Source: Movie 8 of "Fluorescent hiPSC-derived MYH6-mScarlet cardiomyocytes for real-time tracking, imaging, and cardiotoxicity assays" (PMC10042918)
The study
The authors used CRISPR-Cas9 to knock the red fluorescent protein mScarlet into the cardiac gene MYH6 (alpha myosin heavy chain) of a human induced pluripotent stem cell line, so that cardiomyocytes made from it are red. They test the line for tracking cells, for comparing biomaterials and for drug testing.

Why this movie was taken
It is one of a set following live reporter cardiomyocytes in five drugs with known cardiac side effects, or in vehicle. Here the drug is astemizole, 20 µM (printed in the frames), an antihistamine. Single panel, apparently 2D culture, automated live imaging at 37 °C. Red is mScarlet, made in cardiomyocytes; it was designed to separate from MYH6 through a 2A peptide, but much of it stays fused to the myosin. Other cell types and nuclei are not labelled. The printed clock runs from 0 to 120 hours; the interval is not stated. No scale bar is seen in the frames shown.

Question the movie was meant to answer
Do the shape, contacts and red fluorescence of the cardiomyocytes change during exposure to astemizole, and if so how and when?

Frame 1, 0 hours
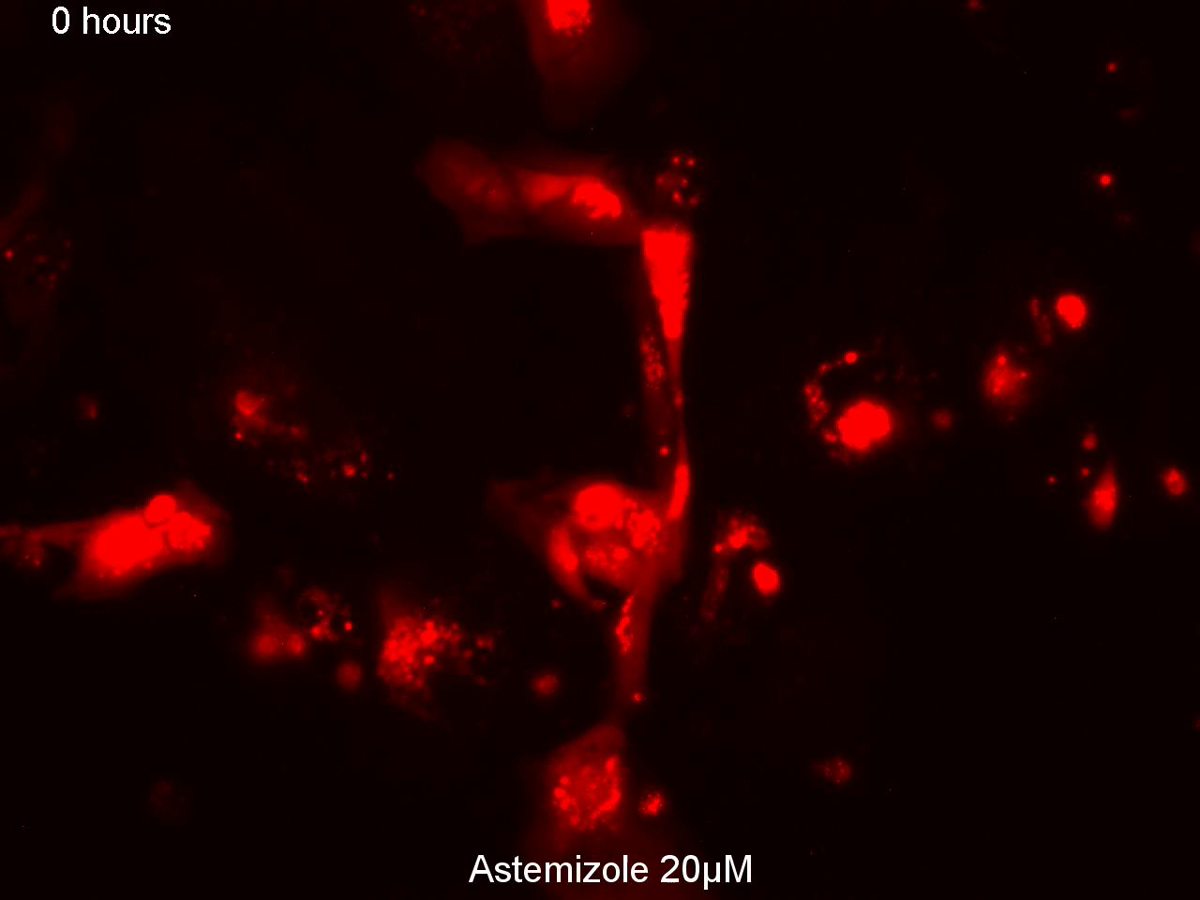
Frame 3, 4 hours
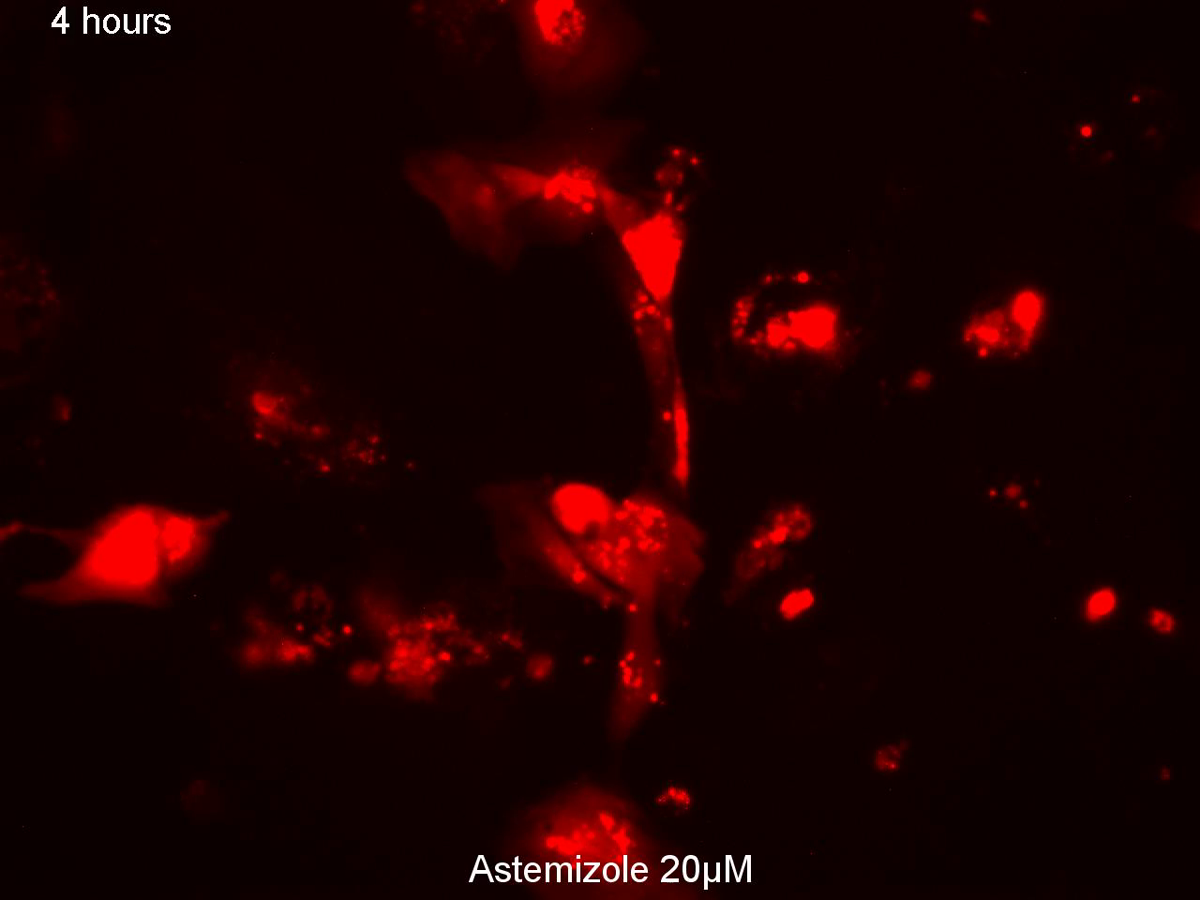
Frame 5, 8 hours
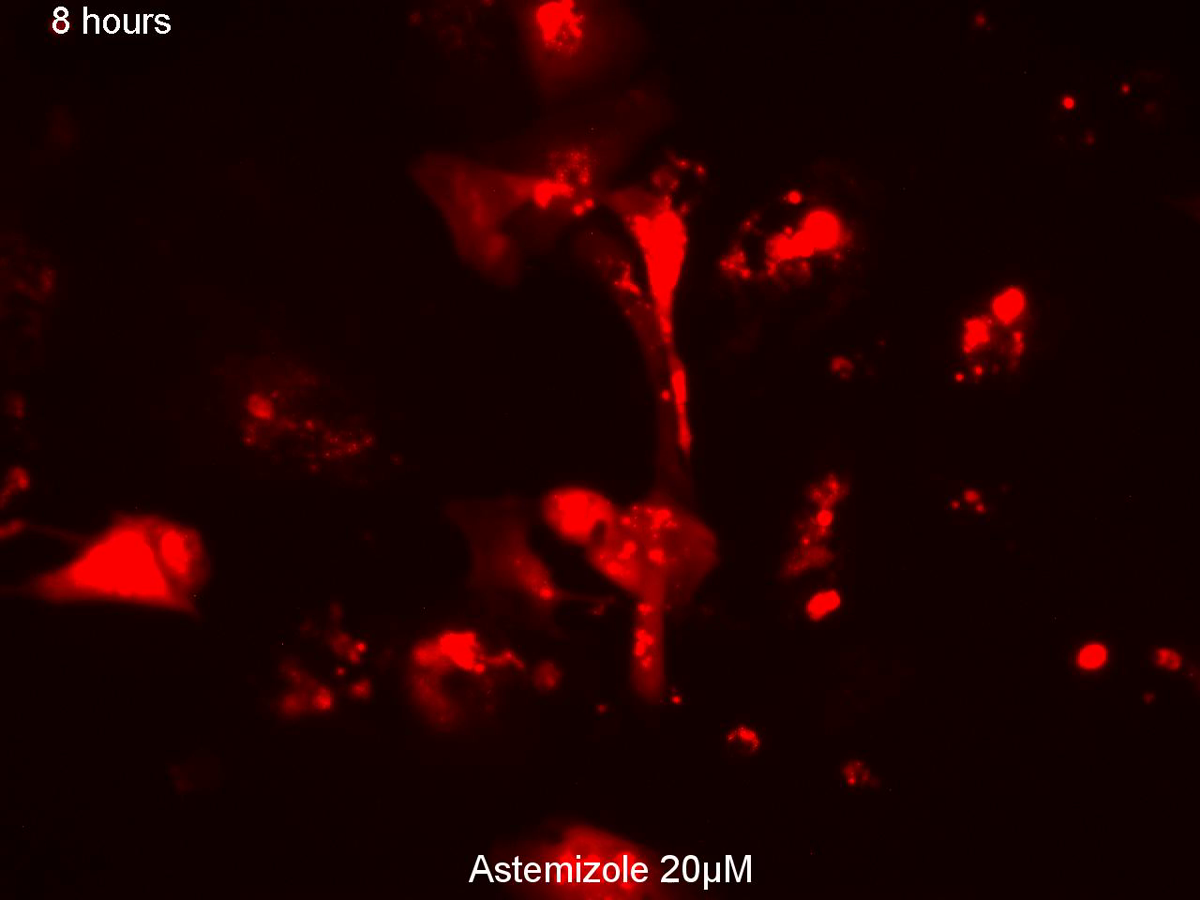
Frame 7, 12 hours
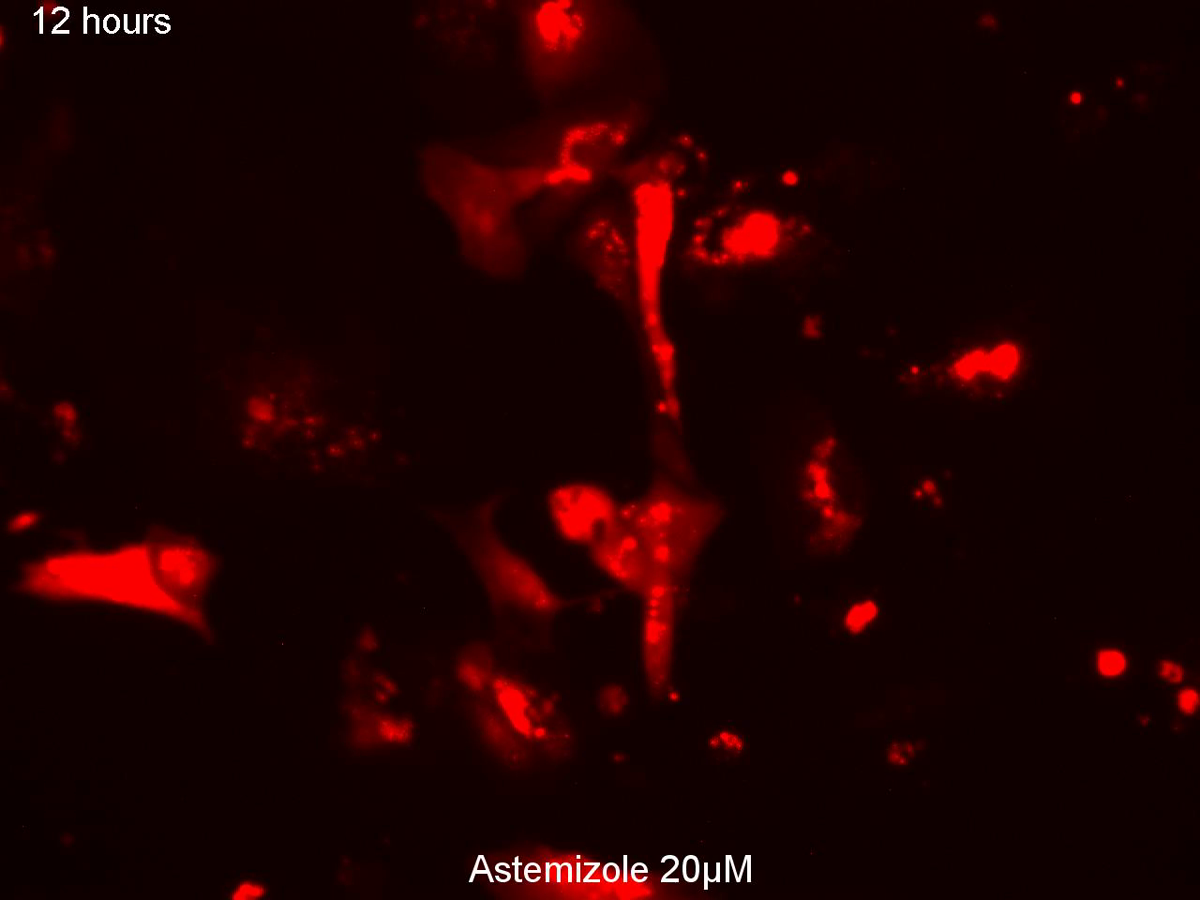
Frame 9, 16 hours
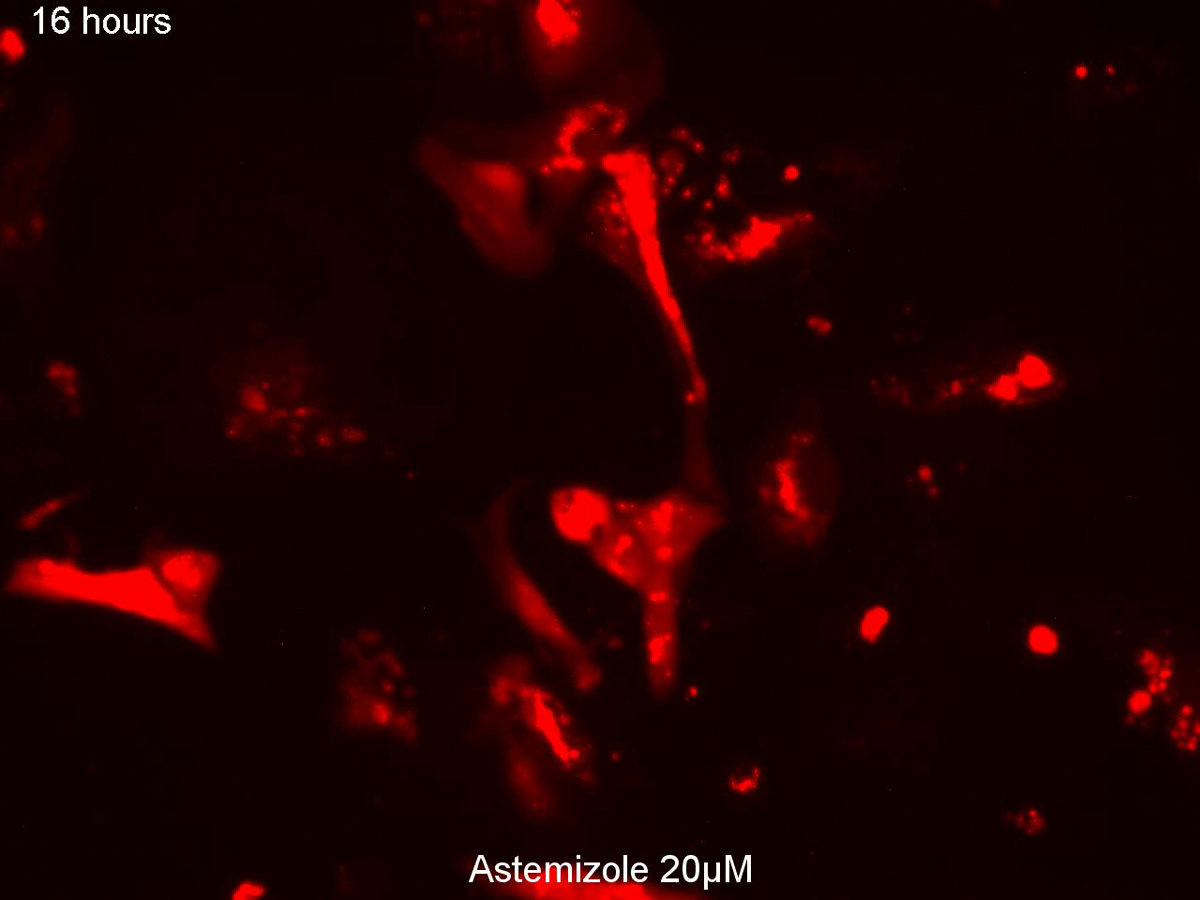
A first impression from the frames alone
Labelled cargo appears to be carried by a migrating, unlabelled cell. Seen: from 0 to 36 h a strongly labelled compact body and an arc of puncta curving round a dark, cell-sized space move together toward the upper edge. The puncta rearrange from an arc (0-12 h) to a straight row (20-28 h) without scattering, and other bodies move in different directions. Inference: the dark space may be the body or nucleus of an unlabelled cell that has engulfed cardiomyocyte fragments, with the puncta as perinuclear phagosomes or lysosomes. mScarlet tolerates acid well enough to glow there. If so, some 'granular cardiomyocytes' in this reporter line may be non-myocytes loaded with reporter, which would confound tracking and counting. A dying cardiomyocyte with its own vesicles is the main alternative.

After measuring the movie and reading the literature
Red granules ride together on a moving cell
In one heart-cell culture given astemizole, one bright red lump and its nearby red granules travel about a third of a millimetre together, as if inside one crawling cell, but the movie cannot tell whether that cell ate pieces of a heart cell or is itself a sick or weakly red heart cell.

Who the carrier is cannot be told here. No nucleus, membrane, troponin or lysosome marker was imaged, and engulfment was seen in 0 events. Those tests cannot be run on this movie.

What is seen. One named body and its satellite puncta travel together to the upper edge, 379 px net by 32 h, about 350 um by the Fig. 7B bar (calibration inferred). One punctum followed by hand stays 38-77 px away; its steps correlate 0.97 with the body vertically, 0.61 horizontally. Chain cells move 29-74 px, so drift does not explain it. Duplicate frames leave ten images at 4 h spacing.

What needs correcting. The row is the formerly round body, stretched from aspect ratio 1.35 to 4.6; an arc survives above it. The dark space is unstable, reaches about 67 um at 24 h, and may then be bounded partly by chain-tip puncta, so it is not securely a nucleus. Its interior is 0 to 10 grey levels above background: dim, not empty.

What it may mean. One crawling cell carrying the red material is likely (about 80%, 1 of 1 body; inferred). A debris-laden non-myocyte and a weakly red or injured cardiomyocyte are then equally likely (about 40% each). In this movie 9 of 9 granular objects move in larger steps than 3 of 3 smooth ones, but elsewhere only 7 of 18 reach the same step. Against an unlabelled carrier, both other granular cells examined, 2 of 2, gained diffuse red: the neighbour at 12-28 h, losing it by 32 h, and a left-hand cell by 16-24 h. The body's signal falls and partly recovers, so digestion is not shown. Lysosomal leak under antihistamines is published in cancer cells but untested here.

Elsewhere. The full pattern was clear in 0 of 5 other movies. Loose automatic criteria find travelling granular bodies in 3 of 5, including vehicle, unverified by eye. Sorafenib has a nearly stationary punctate ring. Drug dependence is not shown.

In print. Fig. 7B shows the body, and its confocal panel shows one puncta-ringed cell, both unremarked in what was read; its 0 h panel resembles the 4 h frame. Fig. S6 images remain unseen. Clearance of dying cells by non-professional phagocytes is established (abstract). What remains is a caution from one body: a granular red object should not be assumed to be a cardiomyocyte, nor assumed not to be one.

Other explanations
A. Weakly expressing or injured cardiomyocyte with its own vesicles, about 40%. FOR: the nearest granular neighbour has almost no diffuse red at 0-8 h (median +1 to +2 grey levels), a filled cell outline at 12-28 h (+7 to +16), and none by 32 h; hand-boxed total 233k, 555k, 142k at 0, 28, 32 h. A left-hand granular cell also gains a dim plateau (area at +3 to +20 levels in its region 17k px at 0 h, 42k at 24 h, 48k at 32 h; a check, region holds other objects; image). So 2 of 2 show that near-absence of diffuse red does not prove absence of own reporter; synthesis, cell thickening and vesicle leak or pH change were not separated. AGAINST: the named body's own dim area does not grow over 0-28 h, and it moves far more than the chain cells.
B. Debris on, or pushed by, an unseen cell, about 15%. FOR: one wide-field channel; chain-tip puncta seem to join; x correlation only 0.61. AGAINST: 0.97 in y and a continuous row.
C. Drift, floating debris, focus or compression, about 5%. AGAINST: chain objects stay nearly in place. Compression does limit the dim-halo reading.

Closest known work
Nearest opened besides the source: PMC4972561 (passages): astemizole LC50 11.1-15.8 uM in lung-cancer lines; cytotoxic antihistamines give galectin-1 puncta, a sign of lysosomal leak. Same drug; different cells, no cardiac reporter, no cargo uptake. It bears only on the neighbour's change, not on the travelling body. Nearest in kind, abstracts only, not opened: PMC5712531 (fibroblasts and epithelia clear dying cells), PMC5101812 and PMC10972593 (macrophages clear cardiomyocytes), PMC3044153 (cells tested for taking up label from dead labelled cells), PMC9989825 (such antihistamines raise lysosomal pH). Seven searches of open titles and abstracts found no report of reporter uptake by non-myocytes in hiPSC-cardiomyocyte culture. Left as new: only an unremarked example, and a caution, in this reporter line.

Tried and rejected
Stage drift. The printed 2 h clock as true sampling: it is 4 h. One persistent dark nucleus: unstable size, failed fits at 4-12 h; interior readings at 12 and 28 h landed on puncta and were dropped. Lack of diffuse red as proof of a non-expressing cell: undermined by 2 of 2 other granular cells. Granularity as a general sign of motility: 7 of 18 outside the main movie. The sunitinib 392 px track as a clean repeat: it passes the masked caption and several similar bodies, so its identity may have jumped. Steady digestion: signal not monotonic. Drug dependence: one field per condition, and vehicle also has one qualifying track.

